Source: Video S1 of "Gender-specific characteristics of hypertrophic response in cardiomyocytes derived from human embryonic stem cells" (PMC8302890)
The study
The authors take a male (XY, RH6) and a female (XX, RH17) human embryonic stem cell line through the same cardiac differentiation protocol in static suspension culture, without sex hormones. They compare the expression of stage markers and of X and Y chromosome genes, and later test the response of the resulting cells to isoproterenol.

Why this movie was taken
It is part of the basic description of the differentiated cultures. It shows cell aggregates after small-molecule cardiac differentiation, which began from aggregates of about 175 ± 25 µm average size. It is a single transmitted-light view with no fluorescent marker; the brown-grey tone is not a stain. The paper does not say which line is shown, the day of differentiation or the frame interval, and mentions no drug treatment for this movie. The bar is labelled only "100 pixel", so the scale in µm is unknown; no clock is printed.

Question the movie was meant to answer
Do the aggregates show any activity of their own in culture, and if so, which ones, where in each aggregate, and with what timing?

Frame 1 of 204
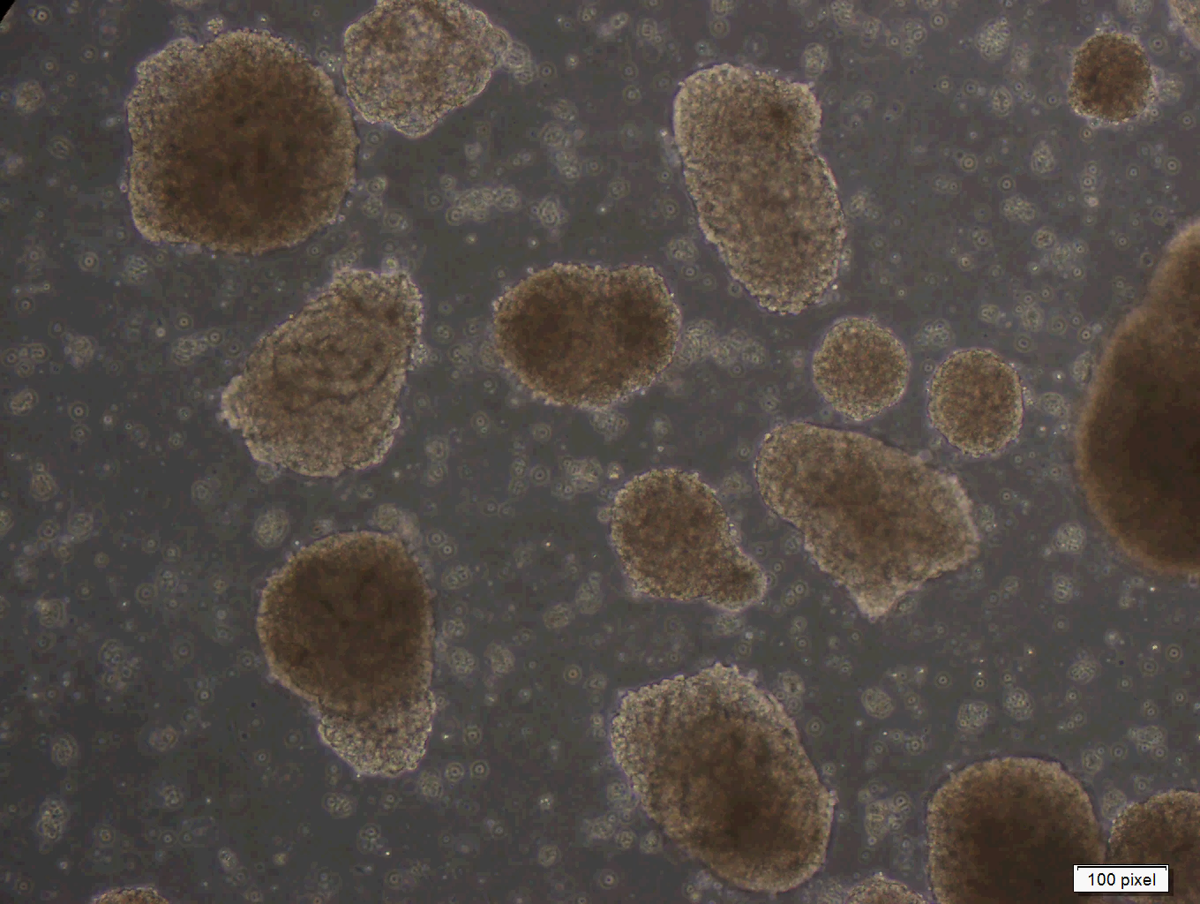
These are free-floating aggregates of human embryonic stem cells that small molecules have steered toward the heart lineage. In such protocols, early Wnt activation followed by Wnt inhibition usually takes the cells through mesoderm and cardiac progenitors to cardiomyocytes, often alongside non-muscle cells. Immature cardiomyocytes typically depolarise on their own, through pacemaker currents and calcium cycling. Calcium entry and release then drive sarcomere shortening, and gap junctions carry the impulse between cells, so a coupled aggregate can contract as one without nerves or hormones. Separate aggregates share no such junctions, so each should keep its own rhythm; the movie tests whether they move, which ones, and from where.

A single frame cannot show beating, so activity is still unknown. The aggregates are cohesive but very unequal: small spheres lie beside large, lobed or elongated bodies, some probably products of fusion or uneven growth. Dense centres transmit little light, mainly because the tissue is thick, so darkness alone does not indicate necrosis. Paler lobes and rims are thinner or looser, with individual rounded cells visible. One aggregate, below the large one near the corner, has curved internal folds, perhaps layered tissue or a collapsed cavity; its fate as muscle cannot be read from shape. Shed single cells and small clumps, probably including dying ones, surround them.

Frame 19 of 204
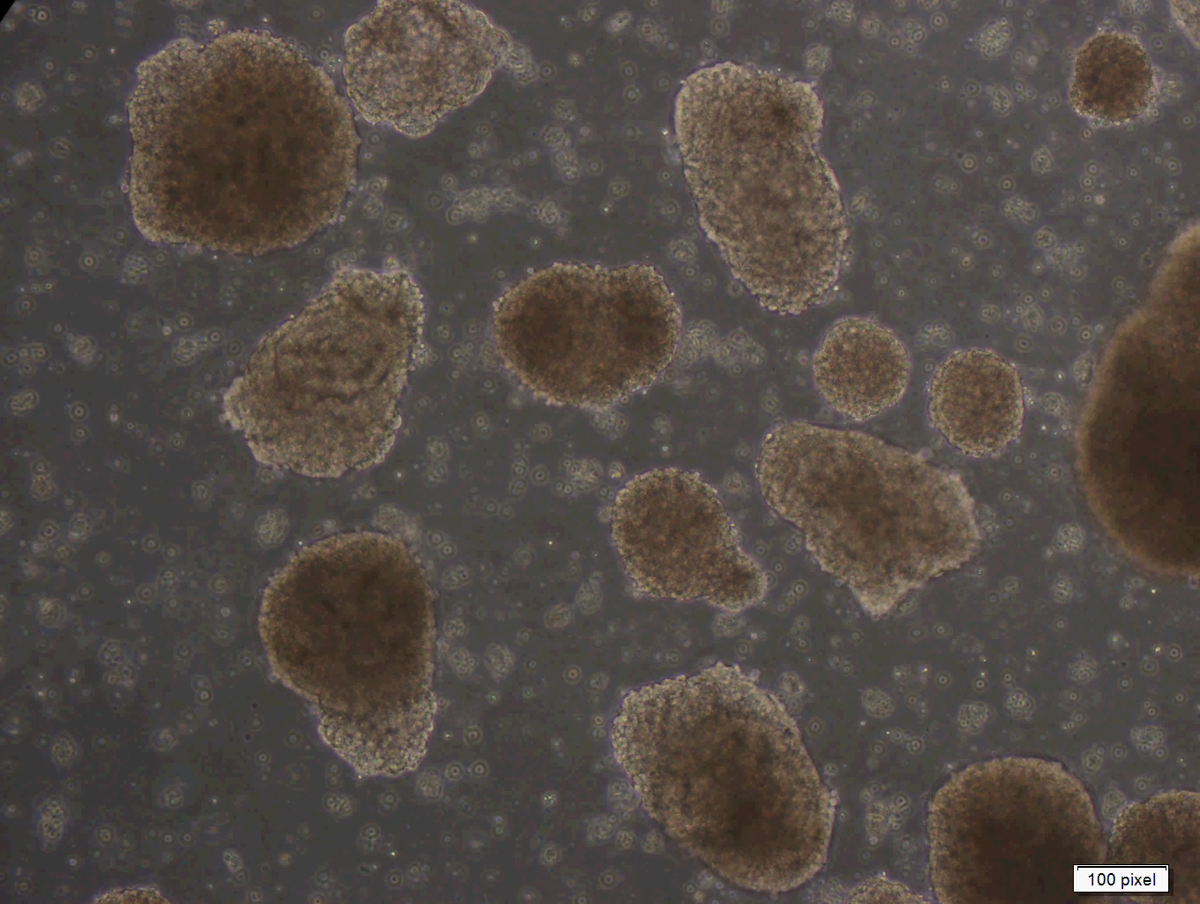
Several aggregates are already beating on their own. The folded aggregate contracts twice, near frames 8 and 18: within about one frame its tapered corner draws in, its lower margin bulges by roughly 2% of its length, and the shape then eases back over three or four frames. It is shortened at frame 19. The angular aggregate makes the same quick-out, slow-back stroke near frames 6 and 14, its pointed corner pushed outward and away from the broad flank. The quick stroke is probably the contraction, because calcium release and cross-bridge pull are faster than calcium clearance and elastic recoil.

Three others move more faintly with the same time course. The large oval aggregate with a pale end twitches near 2 and 11, the elongated one near 4, 13 and 19, and the dense aggregate with a pale lobe turns and flexes near 8 and 15. Each keeps its own timing, as expected of tissues sharing no gap junctions.

On top of this, most aggregates share a tiny rapid rocking while settled cells stay put. That is probably dish or fluid movement. The small spheres and the knobbed aggregate show only this, so muscle there is unproven.

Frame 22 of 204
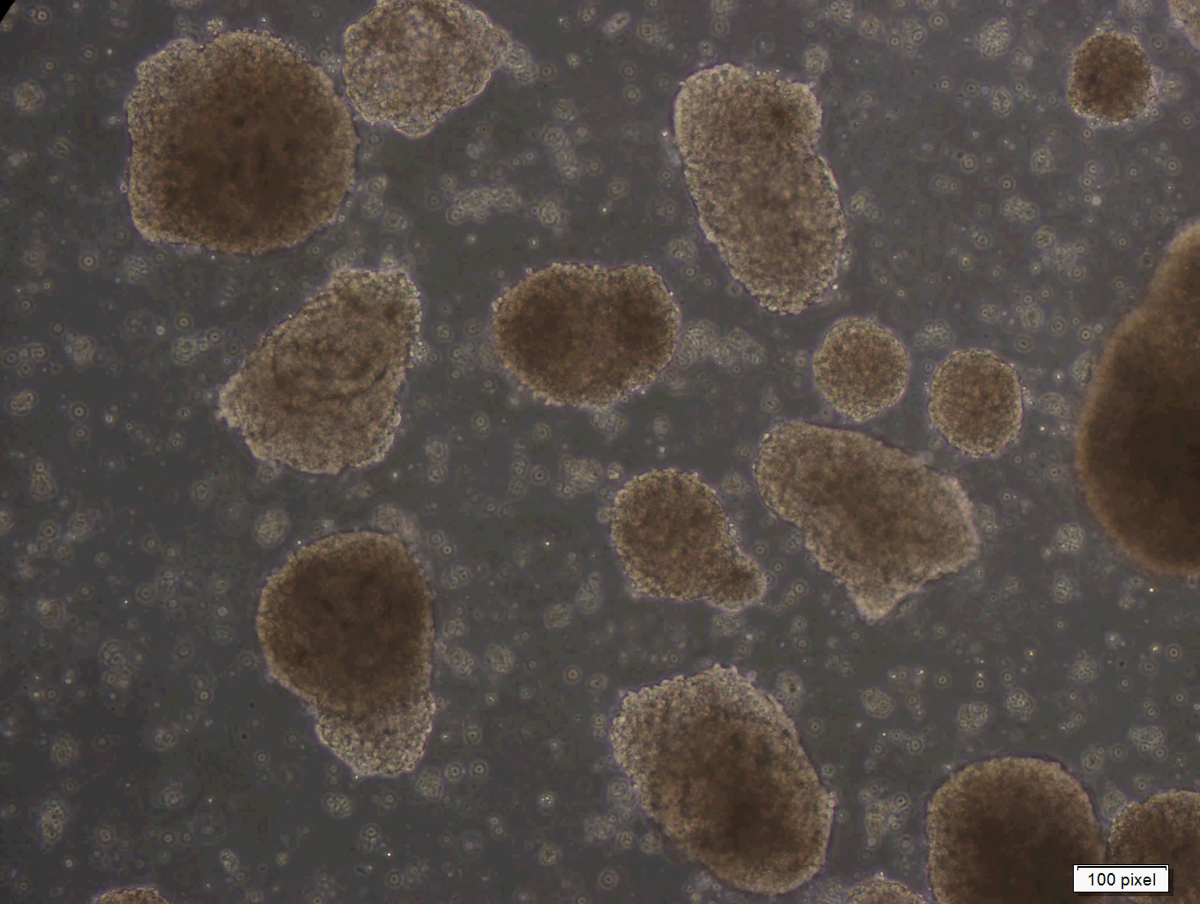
The folded and angular aggregates are in opposite phases. The folded one relaxes from the contraction that began near frame 18: its tapered corner moves out, its lower margin draws in, and it is almost back to rest by frame 22. The angular one contracts at frame 21 and is still contracted at 22, with its pointed corner thrust outward and the notch beside it sharpened. The oval aggregate fires one frame earlier, near 20, while the elongated one lets go of its beat from frame 19.

One tissue is therefore clearing calcium while another releases it. A shared flow or tilt of the dish would push both the same way at the same time, so local, separately paced muscle is the better explanation. The moving margins need not mark the muscle itself, since a patch of coupled cardiomyocytes can pull softer, perhaps non-muscle tissue in at one edge and push it out at another.

The small round spheres show only the slight rocking shared by loosely resting aggregates.

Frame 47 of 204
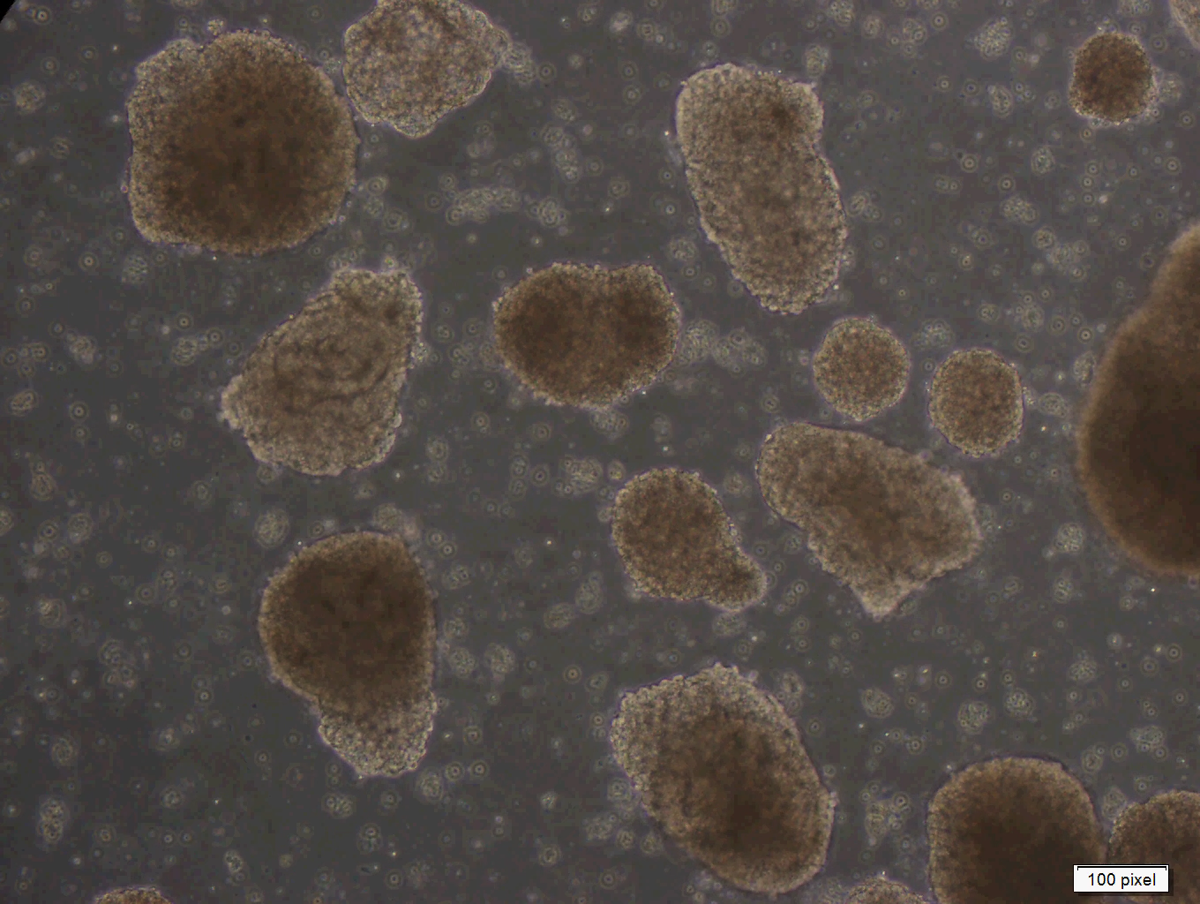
The active aggregates go on beating through this interval. The folded one contracts near frames 26, 33 and 44 and is relaxing by 47. The angular one contracts near 30 and 38, rests, and is just starting another stroke at 47, its pointed corner beginning to swing. The oval aggregate fires near 30 and 39 and again at 47; the elongated one near 29, 34 and 44; the dense aggregate with the pale lobe near 23, 30, 37 and 44. Every stroke is quick out and slower back, as expected when calcium release triggers shortening and reuptake lets the tissue recoil.

The rhythms differ. The pale-lobed aggregate repeats every seven frames or so, almost like a clock, while the gaps in the folded one range from 7 to 11 frames. The elongated one alternates short gaps of 5 with long gaps of 10, perhaps because some impulses fail to produce a contraction.

The pale flank of the large round aggregate also flexes very slightly, about every 5 or 6 frames, while its dense body stays still. That may be a small muscle patch. The spheres and knobbed aggregate only rock.

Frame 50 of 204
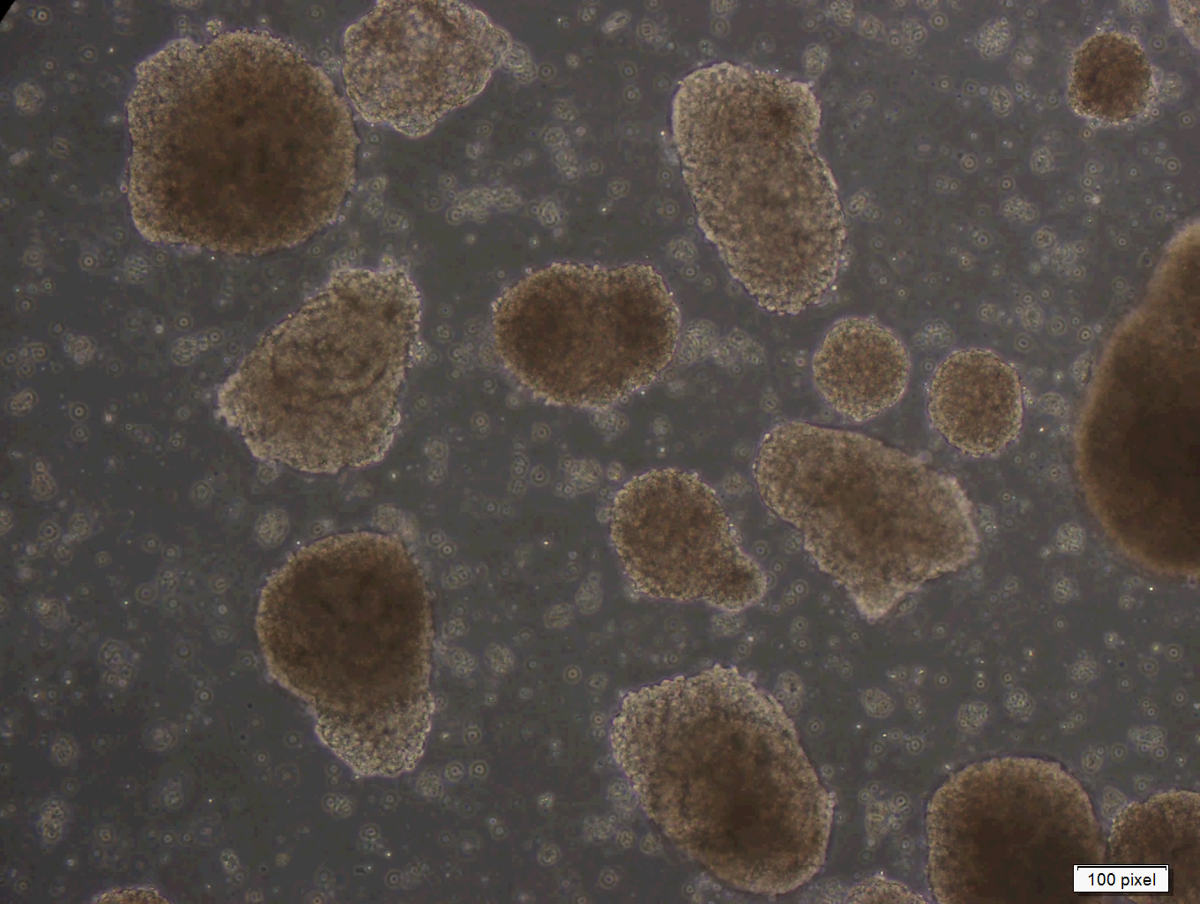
The angular aggregate contracts rather than relaxes here. Its pointed corner thrusts outward and away from the broad flank, peaking at frames 48 to 49, with the notch beside it opening, and is about halfway back by 50. The stroke out takes one or two frames and the return three or four, in this beat as in the earlier ones, so the outward thrust is probably the shortening phase. Muscle deeper in the body may squeeze the soft corner out, and the corner then settles back passively as calcium is cleared.

The folded aggregate does relax: its tapered corner moves out and its lower margin rises, and it is at rest by about frame 49. The oval aggregate peaks at 48 and eases off, and the elongated one fires at 49, its upper end extending away from the lower end. The pale-lobed aggregate is between beats.

Four tissues are therefore at four different points of their cycles within the same few frames, which a shared mechanical disturbance would not produce.

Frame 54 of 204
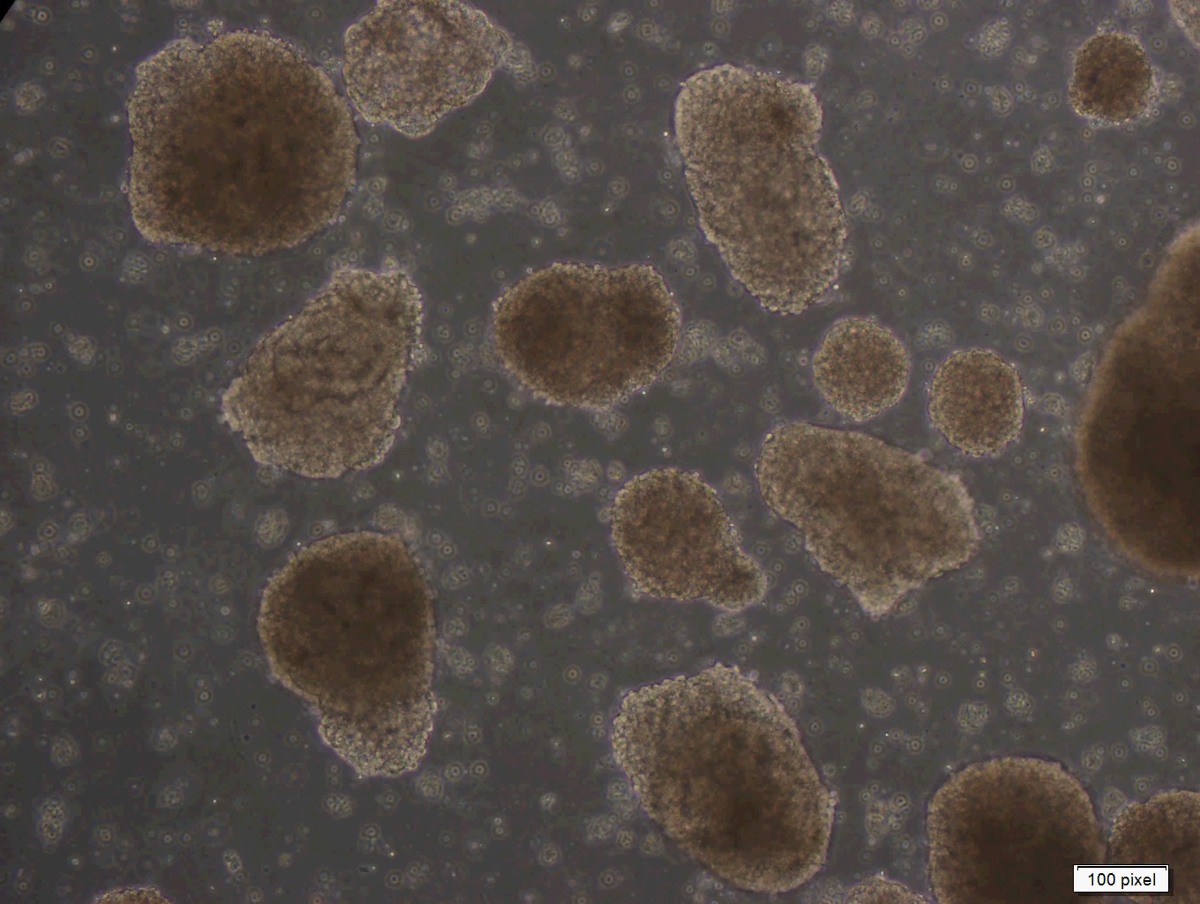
The folded aggregate contracts again after a short rest. Its tapered corner draws inward and slides toward the lower margin, which bulges outward, and its folds tighten. Most of this comes between frames 52 and 53, then the shape holds to 54. The same two shapes keep recurring, as expected if coupled cardiomyocytes fire repeatedly and pull on compliant layers. The bulging margin is probably displaced passively.

The angular aggregate does the reverse. Its pointed corner settles back toward the broad flank and is at rest by about frame 52, so that movement is relaxation, while its neighbour fires. The elongated aggregate also relaxes, and the oval one rests.

The dense aggregate with the pale lobe twitches near frame 52: it turns slightly and its lobe bends against the core, then returns. Its movement repeats about every seven frames, a period no other aggregate shares, so it is probably driven by its own muscle rather than nudged by fluid. The spheres only rock.

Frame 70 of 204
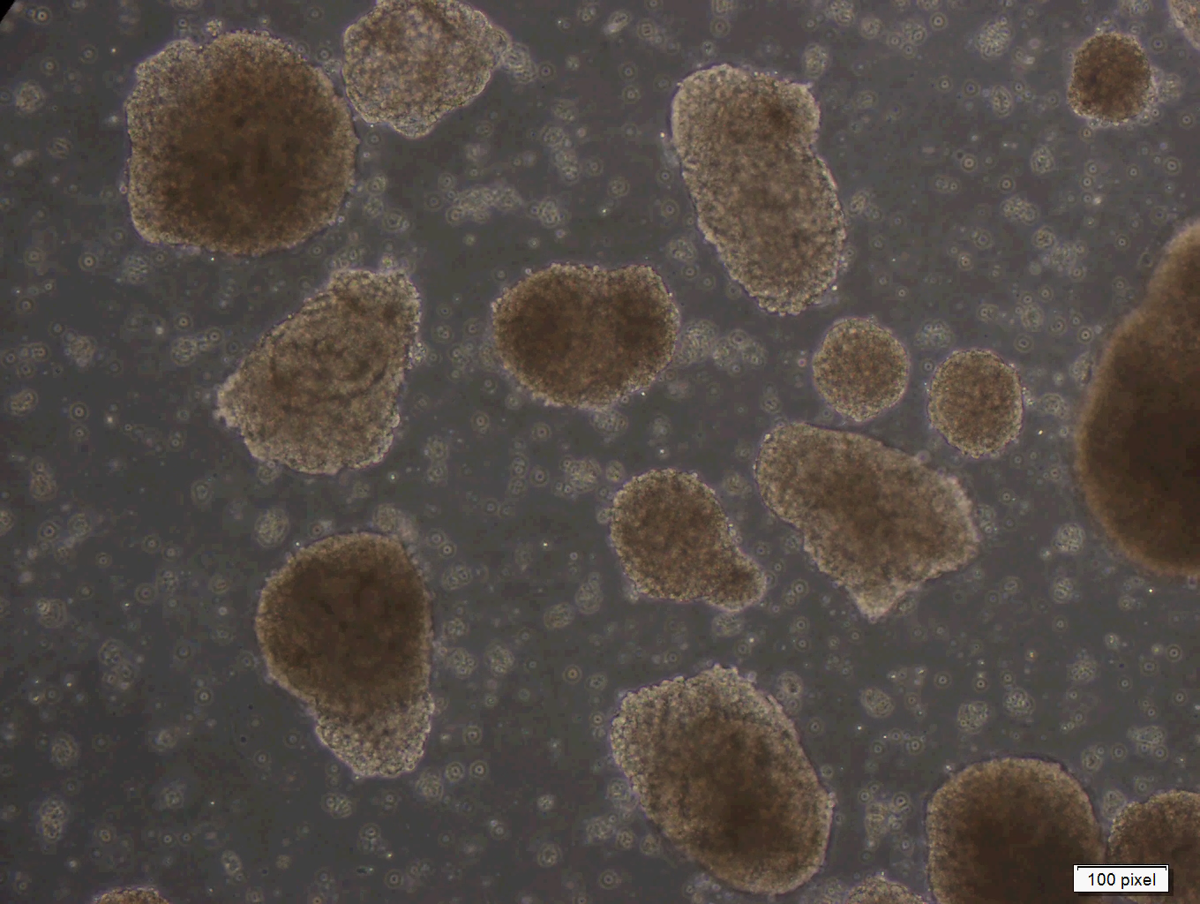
The folded aggregate keeps cycling. It has let go by about frame 57, rests to 62, contracts within one frame at 63, is shortened through 64, and is back at rest by about 68. Returning to the same two shapes argues against tilt or one-way remodelling. The coupled cardiomyocytes probably repeat calcium release and reuptake, while compliant layers spring back between shortenings.

The angular aggregate beats twice, its pointed corner thrust out near frames 57 and 66 and back at rest by 61 and 70. Its first beat falls while the folded aggregate rests; its second comes three frames after the folded one fires.

Three other aggregates are active too. The large oval one with the pale end contracts near 57 and 67, its dense body shifting within the outline; the elongated one near 59 and again at 70; and the dense aggregate with the pale lobe near 59 and 66. Their fainter movements are each local and repeatable, with a fast onset and slower return, so weak contraction explains them better than drift. The small spheres and the knobbed aggregate hold their shape.

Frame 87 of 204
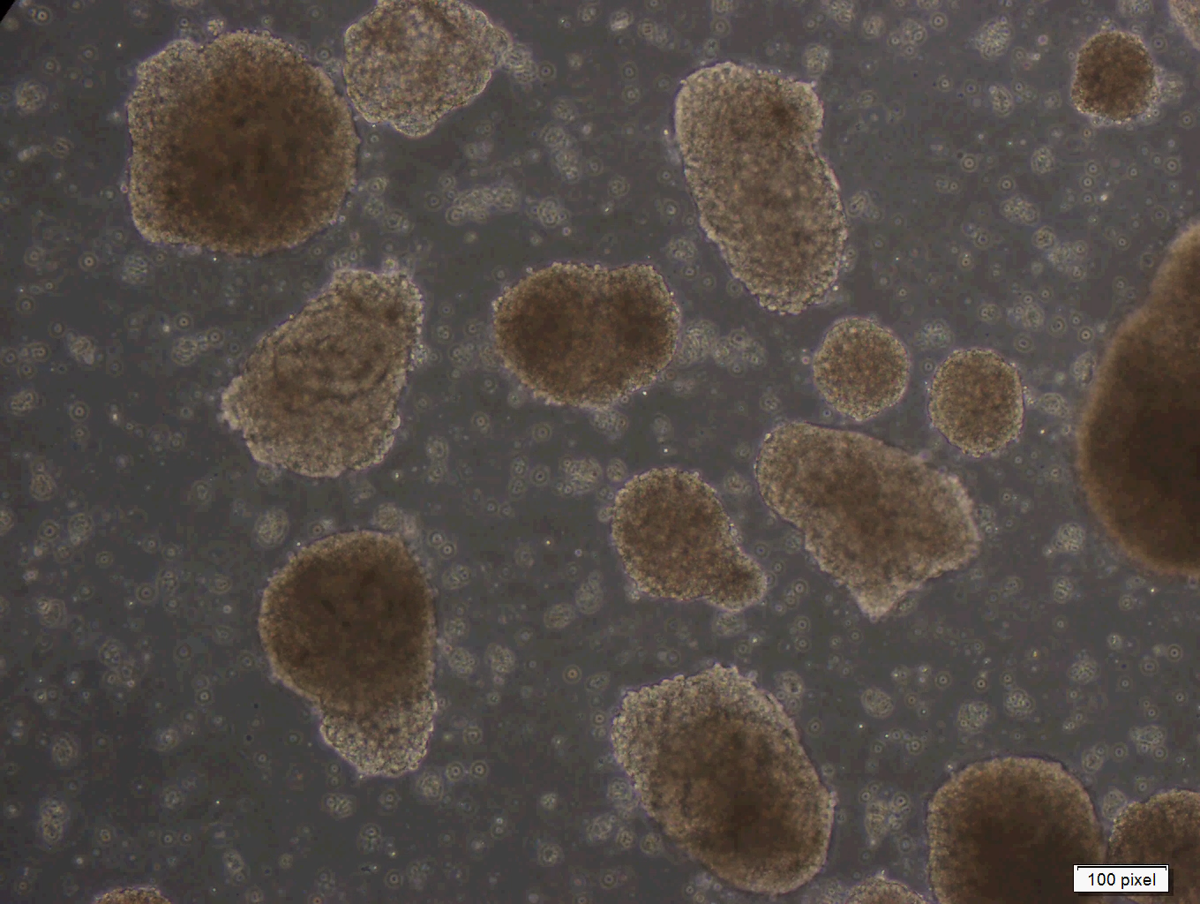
The folded aggregate contracts near frames 73 and 85 and ends shortened, its tapered corner in, its lower margin bulging and its folds sharp. The gap of 12 frames follows one of 10, so its pacemaking is only roughly regular, as is usual for immature cardiomyocytes; beat-to-beat variability is well described in human embryonic stem cell-derived heart cells [PMC6773847].

The angular aggregate contracts near 75 and 84 and by frame 87 is already easing back. It fires two frames after the folded aggregate in the first beat and one frame before it in the second, so neither consistently leads.

The other active tissues keep their own schedules: the oval aggregate near 76 and 86, the elongated one near 82 and 87, and the dense aggregate with the pale lobe near 73, 80 and 86. The last turns almost as a unit, core and lobe together with a slight bend between them, about every seven frames while settled cells stay put. Its neighbours do not share that rhythm, so intrinsic contraction is likelier than rocking of the dish. The knobbed aggregate shows only the shared rocking.

